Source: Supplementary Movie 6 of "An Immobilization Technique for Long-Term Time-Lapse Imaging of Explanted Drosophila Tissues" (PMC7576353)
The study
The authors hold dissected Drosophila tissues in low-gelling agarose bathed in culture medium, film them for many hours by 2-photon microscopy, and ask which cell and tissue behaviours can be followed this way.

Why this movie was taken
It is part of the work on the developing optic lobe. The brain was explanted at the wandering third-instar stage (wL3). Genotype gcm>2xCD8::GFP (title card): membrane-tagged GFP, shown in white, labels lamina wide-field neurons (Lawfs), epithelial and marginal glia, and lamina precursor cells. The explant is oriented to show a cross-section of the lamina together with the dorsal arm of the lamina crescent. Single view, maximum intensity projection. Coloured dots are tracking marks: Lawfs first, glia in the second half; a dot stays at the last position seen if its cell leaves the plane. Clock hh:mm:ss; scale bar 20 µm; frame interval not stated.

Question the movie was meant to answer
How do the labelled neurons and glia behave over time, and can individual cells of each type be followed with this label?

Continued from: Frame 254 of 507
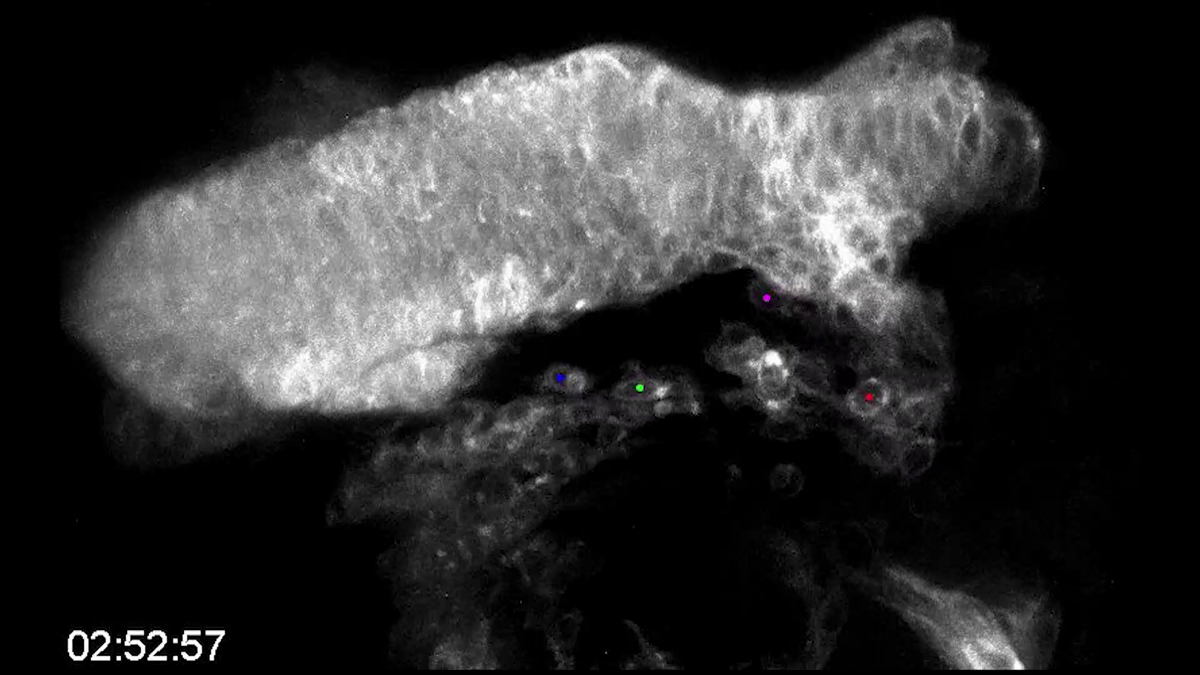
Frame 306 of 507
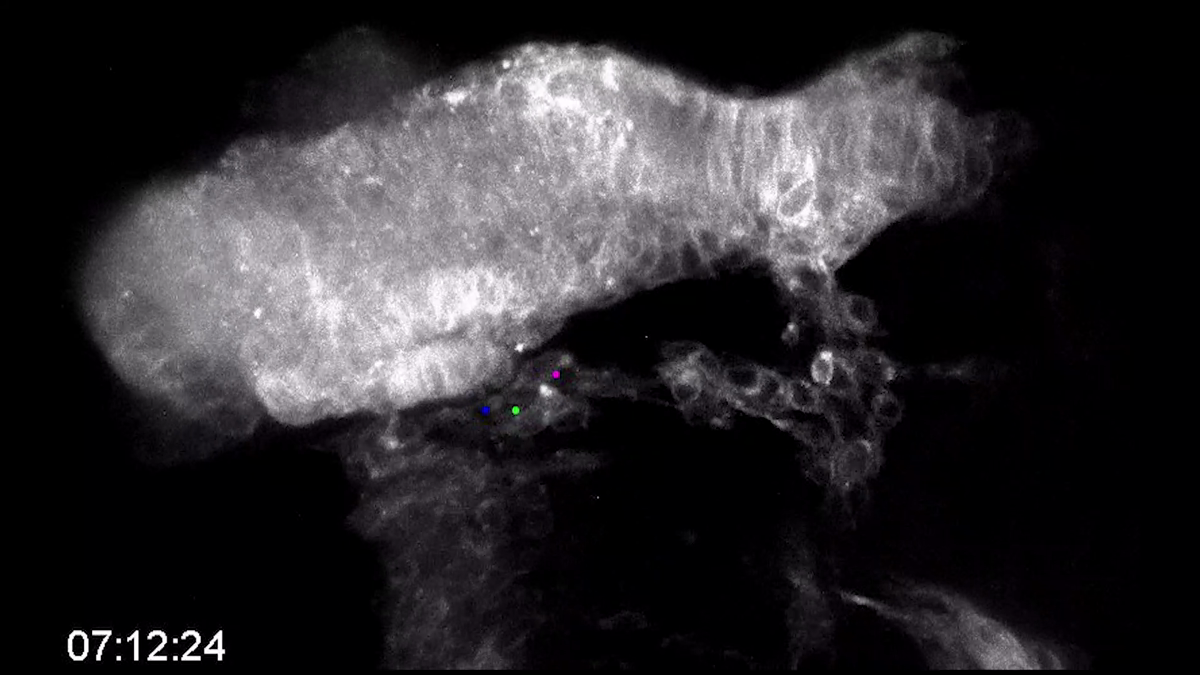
Lawfs keep streaming out of the dorsal domain over these four hours, though not every labelled cell takes the same way. The tracked cell at the cluster's edge crosses the gap, joins the chain by about five hours and slows near the two leaders at the medulla border, repeating the first cell's route. The front leader's dot is fixed from 04:05, so it may only mark where that cell left the plane, while the second creeps on by less than one cell diameter until about six hours. The cell at the bend advances about two diameters by 03:50; its mark then drops back in a single step and stays fixed, so retreat cannot be told from loss.

Meanwhile a rounded cell leaves the underside of the bend after 04:19, and by 05:38 it heads a short file touching the processes of the strongly outlined deep cells. Another moves off the stream's outer side after 05:10 and trails a thin process by 06:21. They may be straying Lawfs, or another gcm-labelled type using other substrates.

The bright cluster thins to a narrow neck, where cells become spindle-shaped, as in squeezing through a tight passage. The chain refills between three and six and a half hours, so its earlier sparseness did not mean the stream was running out.

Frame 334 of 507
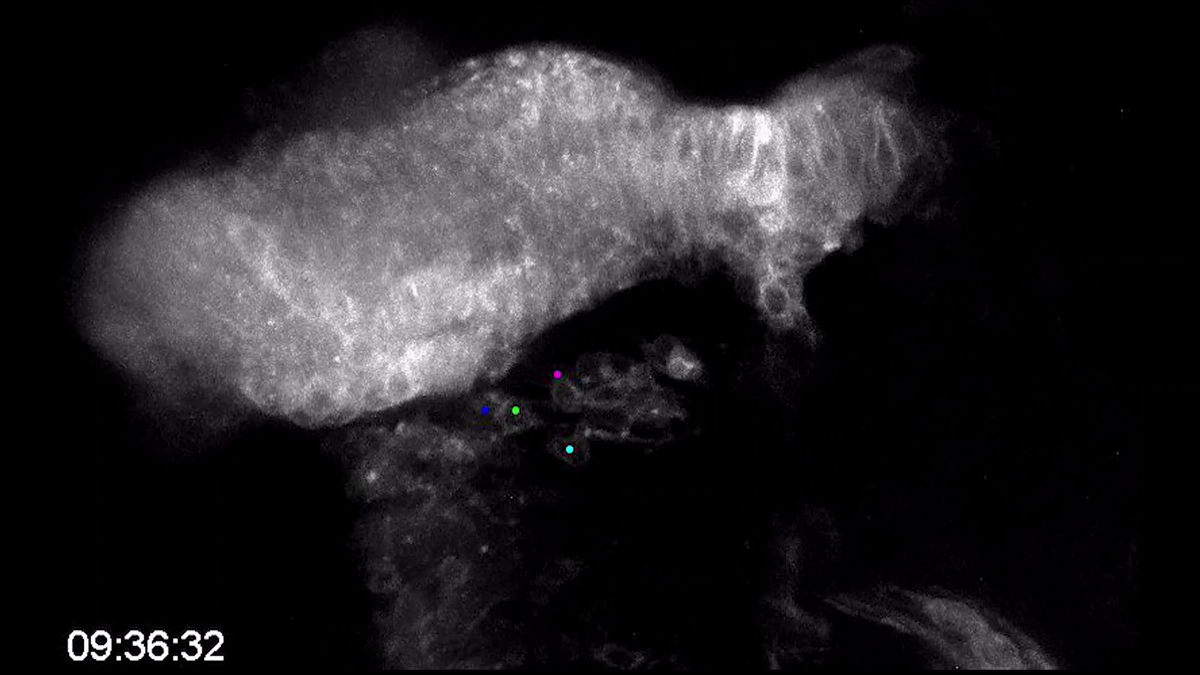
Lawfs move on toward the medulla border faster than new cells replace them, so the stream loses its connection to the dorsal exit. At 07:12 the chain still reaches back to the neck, but by 08:24 a loose clump has pulled ahead, and by 09:36 a wide gap separates them. This suggests that departures come in bursts, although cells may also have left the plane as the chain dimmed.

A newly tracked cell advances slowly until 07:55, runs about three cell diameters in half an hour, then pauses near 08:46–09:07 before turning deeper, away from the lamina. The three earlier dots stay fixed, so arrival cannot be separated from loss.

In the dorsal domain, bright tapered outlines stretch from rounded cell bodies toward the outer surface. One strongly outlined body shifts about half a cell diameter inward by 07:48 while its strand toward the outer side remains, then merges with the bright cluster. The rounded cell at the neck at 08:24 was already there by 07:48, so it is probably not this one. Such a shift may begin delamination, but a nucleus moving within an elongated epithelial cell would look alike, and no attachment is seen to release.

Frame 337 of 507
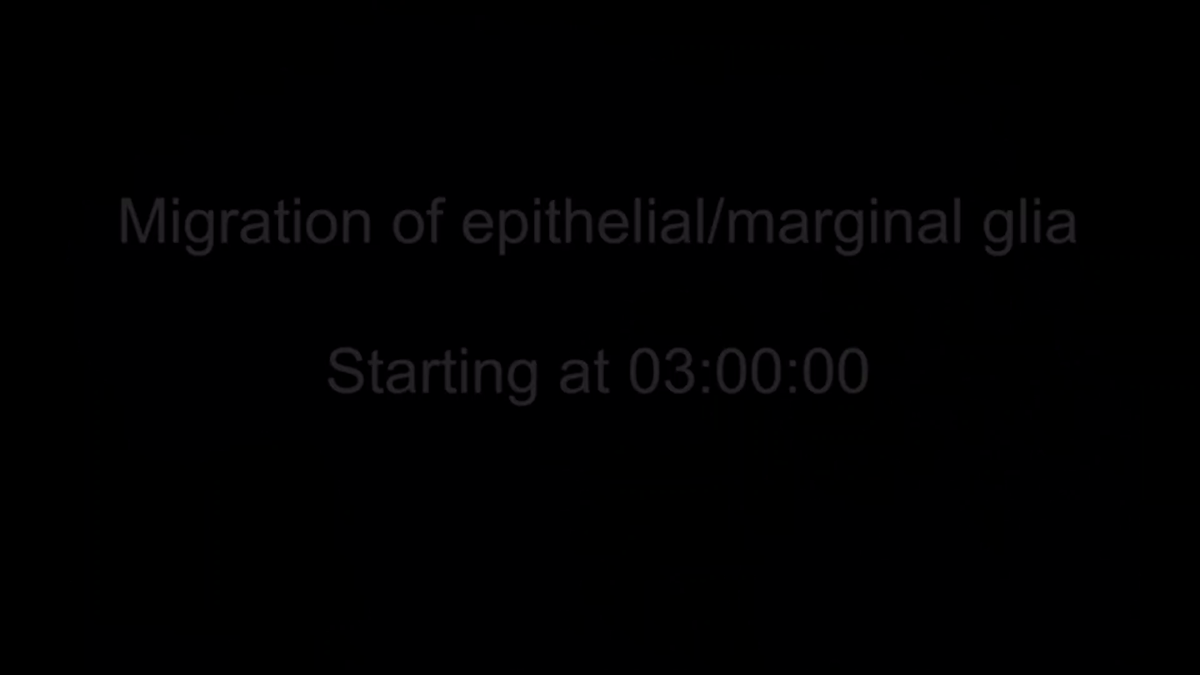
No tissue is shown in this interval: the GFP has not been lost, and the movie has cut from the Lawfs at 09:36 to a card announcing epithelial and marginal glia from 03:00:00. If this is the same recording, the clock goes back to when the first tracked Lawf was nearing the medulla border and the stream was still leaving. Glial movement can then be compared with Lawf migration in the same hours and the same culture conditions.

The glia should diverge from the Lawf route, staying within the lamina and moving from the dorsal domain toward the two faces of the presumed growth-cone plexus. In earlier work, photoreceptor axons were needed for glia to enter the lamina, and scaffold axons laid down by other neurons guided them. Neither is labelled here. Glia will probably be harder to follow than Lawfs, because they travel among densely labelled lamina cells rather than across an unlabelled gap.

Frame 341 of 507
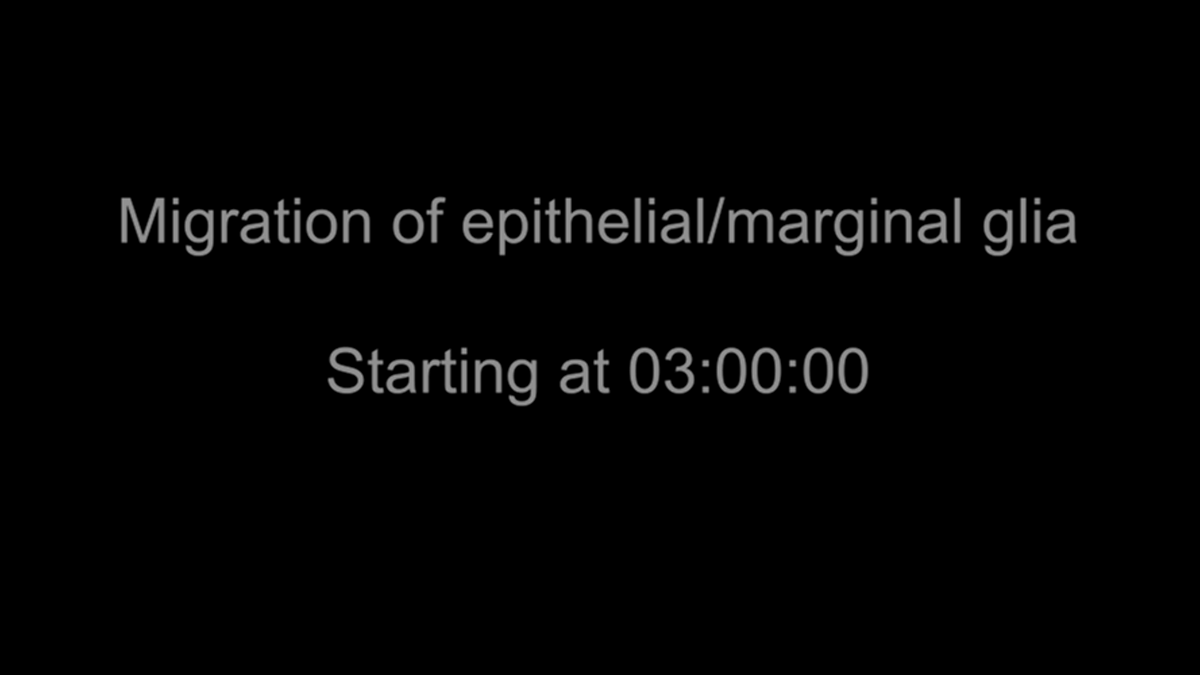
The lamina is still out of view: only the announcement of the glial sequence is brightening, so this interval shows nothing about how epithelial or marginal glia behave.

The card names the two glial types together, which fits a label that cannot tell them apart. Only a cell's final position, on the outer or inner face of the presumed growth-cone plexus, could suggest which type it is.

Movement will also need a stricter test than for Lawfs. In normal development the lamina grows as new columns are added, so glia could be carried along with surrounding tissue. A glial cell that changes neighbours, or overtakes adjacent lamina cells, would be better evidence of active migration than displacement alone.

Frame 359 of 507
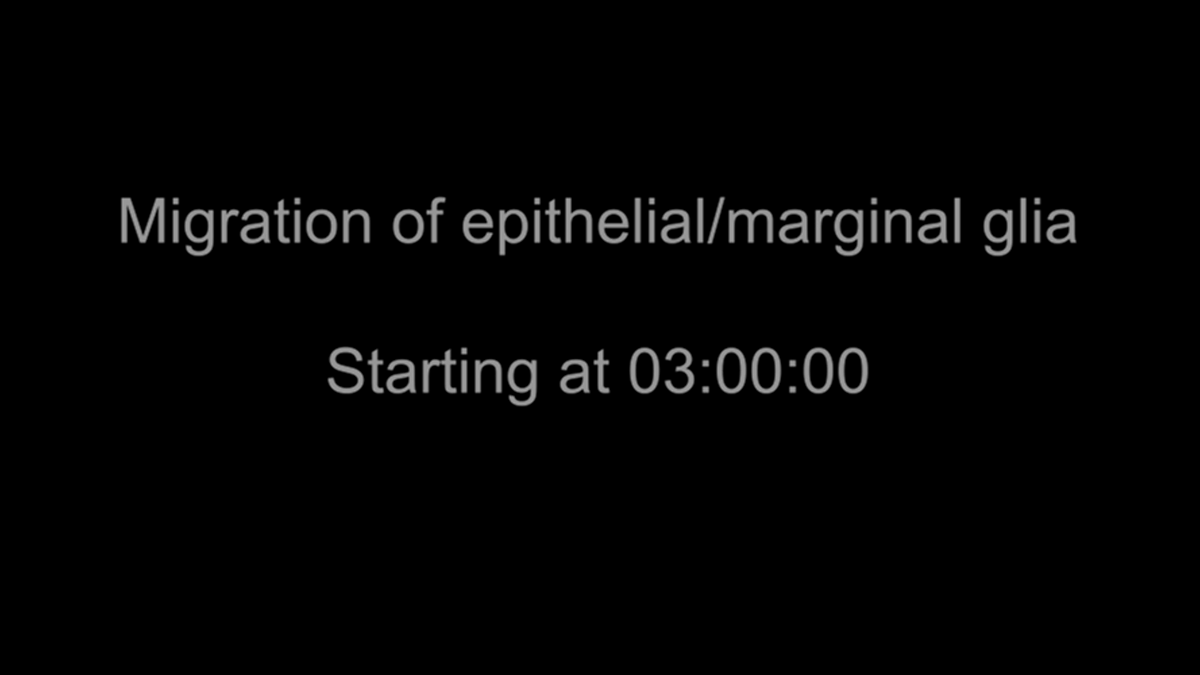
The lamina stays out of view while the card announcing the glial sequence brightens and fades, so this interval shows nothing about how epithelial or marginal glia behave.

When the tissue returns, the place where glia leave the dorsal domain will be informative. Lawfs left through the narrow neck at its inner border. If glia use the same exit and turn into the lamina only afterwards, the two cell types probably respond differently to guidance cues or substrates beyond a shared starting point. If glia leave from another face of the domain, they may already be sorted before they depart. Either pattern would concern routes only. Gcm drives the label in both cell types, and no glia-specific marker such as Repo is shown, so the movie cannot reveal when a cell commits to a glial or neuronal fate.

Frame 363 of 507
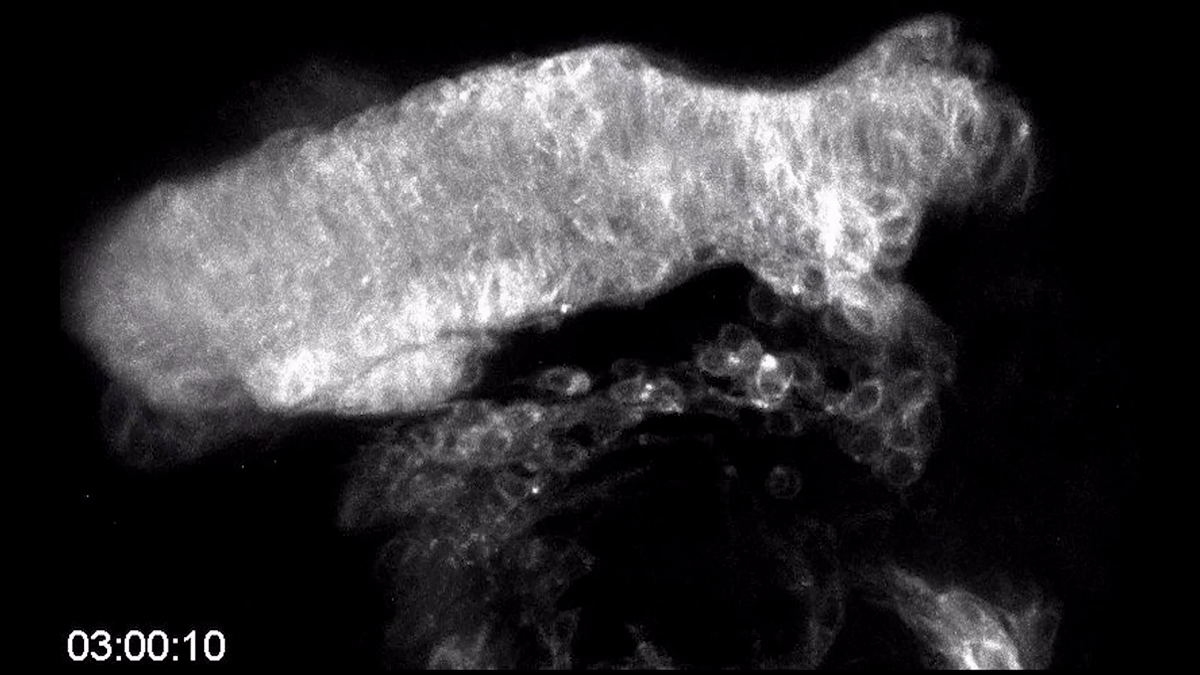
The lamina is back in view at 03:00:10, with glia already settled in its far part while the Lawf stream is still crowded below. The layout matches the earlier sequence, so this is almost certainly the same explant, and both migrations can be compared over the same hours.

The two faces of the presumed growth-cone plexus are unequally filled. Bright, upright cells, probably epithelial glia, line the outer face and continue some way toward the dorsal domain. On the inner face, probable marginal glia form a thick wedge that ends bluntly at the unlabelled gap. Between there and the dorsal neck, the lamina's inner margin carries only scattered rounded outlines, which could be glia on their way or lamina cells. That margin is a plausible path for new arrivals, and the wedge's blunt end may be where later ones join.

No glial cell is marked yet, and one time point cannot show movement.

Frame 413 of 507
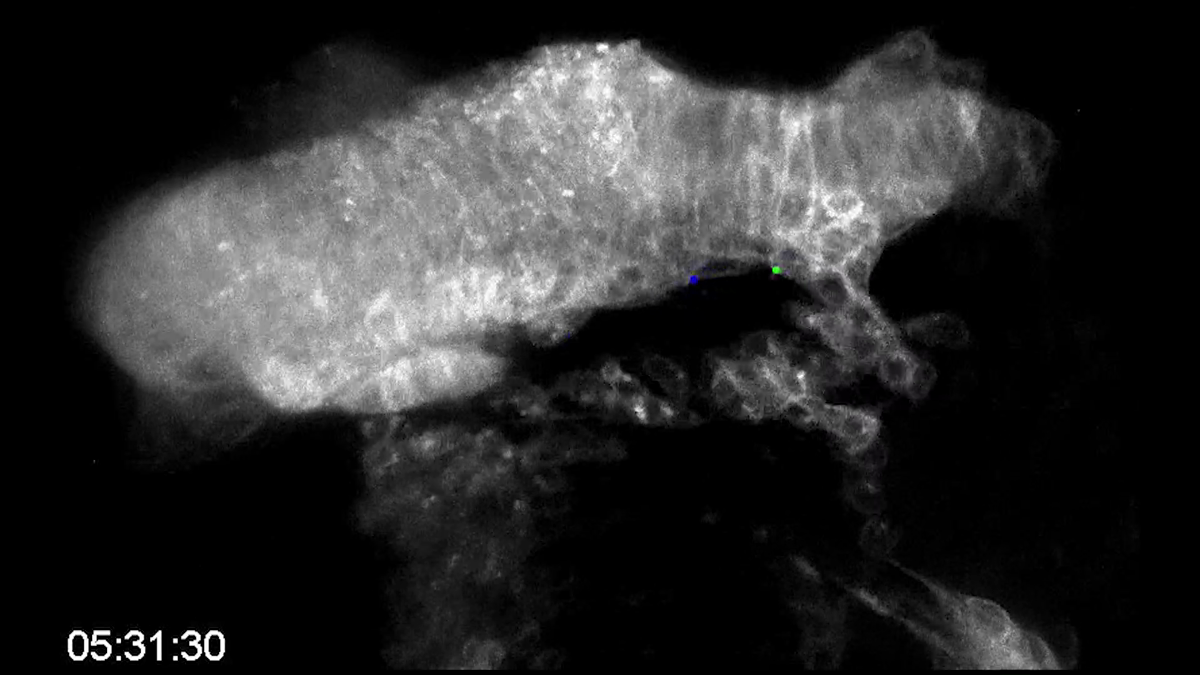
Glia are now entering the lamina by a route distinct from the Lawf stream. By 04:05 the first tracked glial cell sits where the lamina's inner margin meets the dorsal cluster, and it then follows that margin toward the far lamina. It covers about two cell diameters by 04:48 and less than one more by 05:31. The surrounding tissue moves the same way by less than half a diameter, so this is probably active migration rather than carriage. Around 04:48 a thin, tapered outline hugs the margin at the tracked cell, suggesting that glia flatten against a substrate, perhaps the unlabelled scaffold axons.

A second cell is marked at the same corner by 05:31, consistent with glia following one another. Meanwhile Lawfs still pass through the narrowing neck beside it. The routes therefore diverge right at the domain's inner border, although neither glial cell's departure was tracked. Farther along, an unmarked rounded cell bulges from the margin just ahead of the presumed marginal glial wedge from about 04:10, perhaps a glial cell arriving there.

Bright specks roughly double in the outer lamina, possibly membrane vesicles or dying cells.

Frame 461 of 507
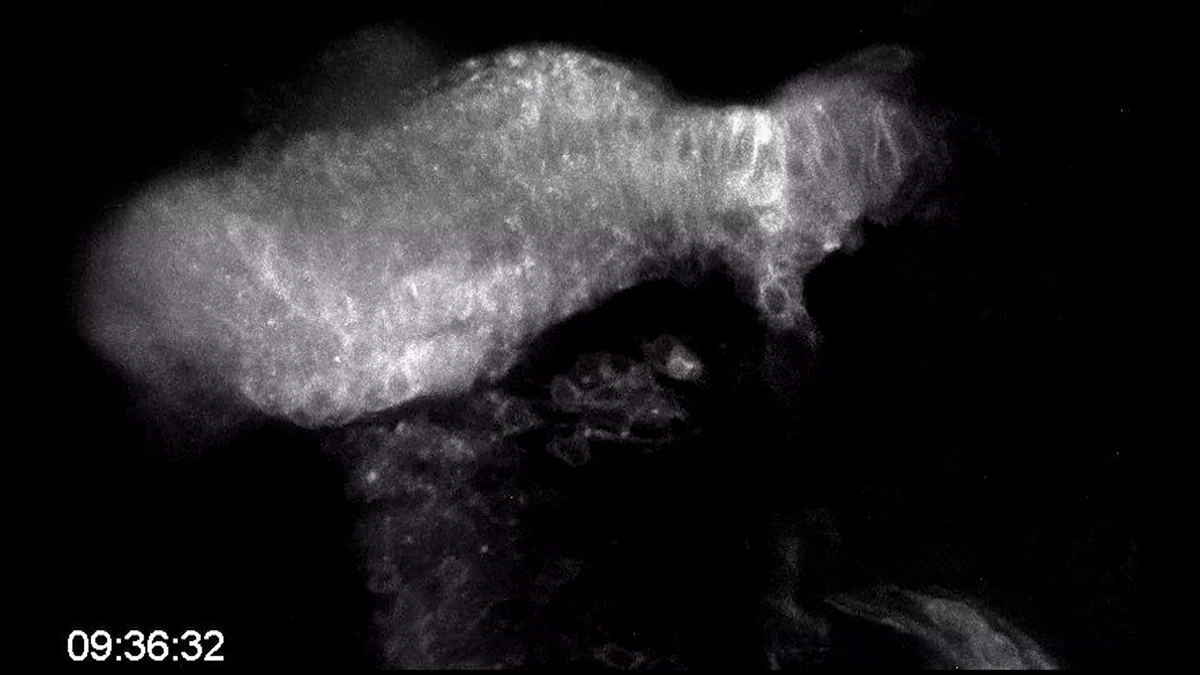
A second glial cell takes the first one's route, so glia appear to share a path along the lamina's inner margin. It leaves the corner beside the dorsal cluster and covers about two and a half cell diameters by 06:50, then somewhat more until its mark becomes fixed at 07:34. The surrounding margin and dorsal domain drift the same way by about one diameter, so active migration remains likely for the rest. The second cell passes the first one's mark, but that mark stayed at its 05:31 position, so overtaking cannot be told from loss of the first cell. Both end short of the presumed marginal glial wedge, so arrival, and glial subtype, remain unproven.

The unmarked cell ahead of the wedge flattens back into the margin by about 07:00, and the gap between wedge and lamina narrows, through glial filling or tissue remodelling. By 09:36 the dorsal domain has lost about half its visible area and lies nearly two cell diameters closer to the far lamina, which stays almost fixed, so the tissue is contracting or rotating. Its exit holds few cells, and the Lawf clump lies separate. The outer specks stop increasing after about 06:30, which argues against steadily spreading cell death.

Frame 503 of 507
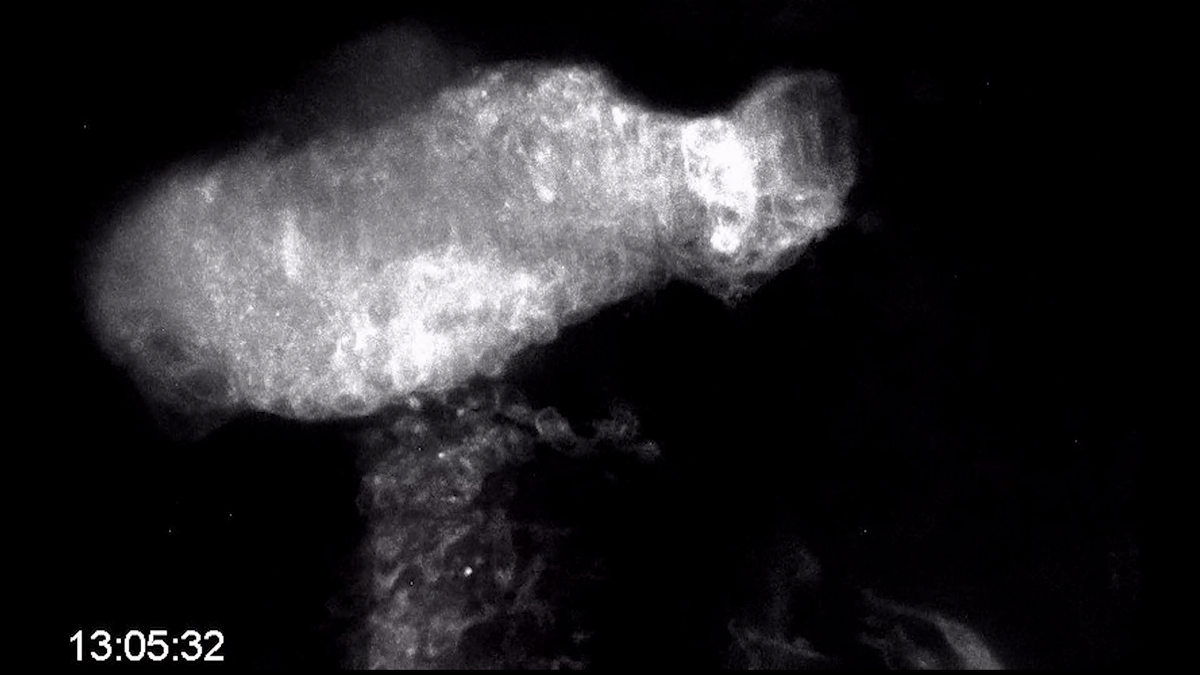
The Lawf stream is ending, and no new one forms. The last clump closes on the medulla border, mostly by 11:17, leaving a short strand that hardly advances. More outlined cells show in the medulla cortex by 13:05, consistent with Lawfs settling there, although the whole tissue also looks brighter.

The dorsal domain keeps shrinking and moving toward the far lamina, by about one more cell diameter, so the exit itself is displaced as the tissue contracts or rotates. Strongly outlined cells that first span the domain show bodies slightly deeper by 11:17, and a rounded one lies at the base of a dense cluster by 13:05. The net shift is small, so delamination cannot be told from a nucleus moving within an elongated epithelial cell. The neck frays into thin processes at 11:17, then shortens to a blunt cone. Cells may accumulate because the exit is failing, because normal Lawf supply is ending, or because contraction crowds them together.

The lamina's inner margin fills and its glial region broadens. At 12:22 a strongly outlined profile extends across both faces of the seam, possibly a glial cell bridging the two layers, although overlapping cells could look the same. Outer specks stay about as numerous as before, so local cell death remains possible without a clear increase.

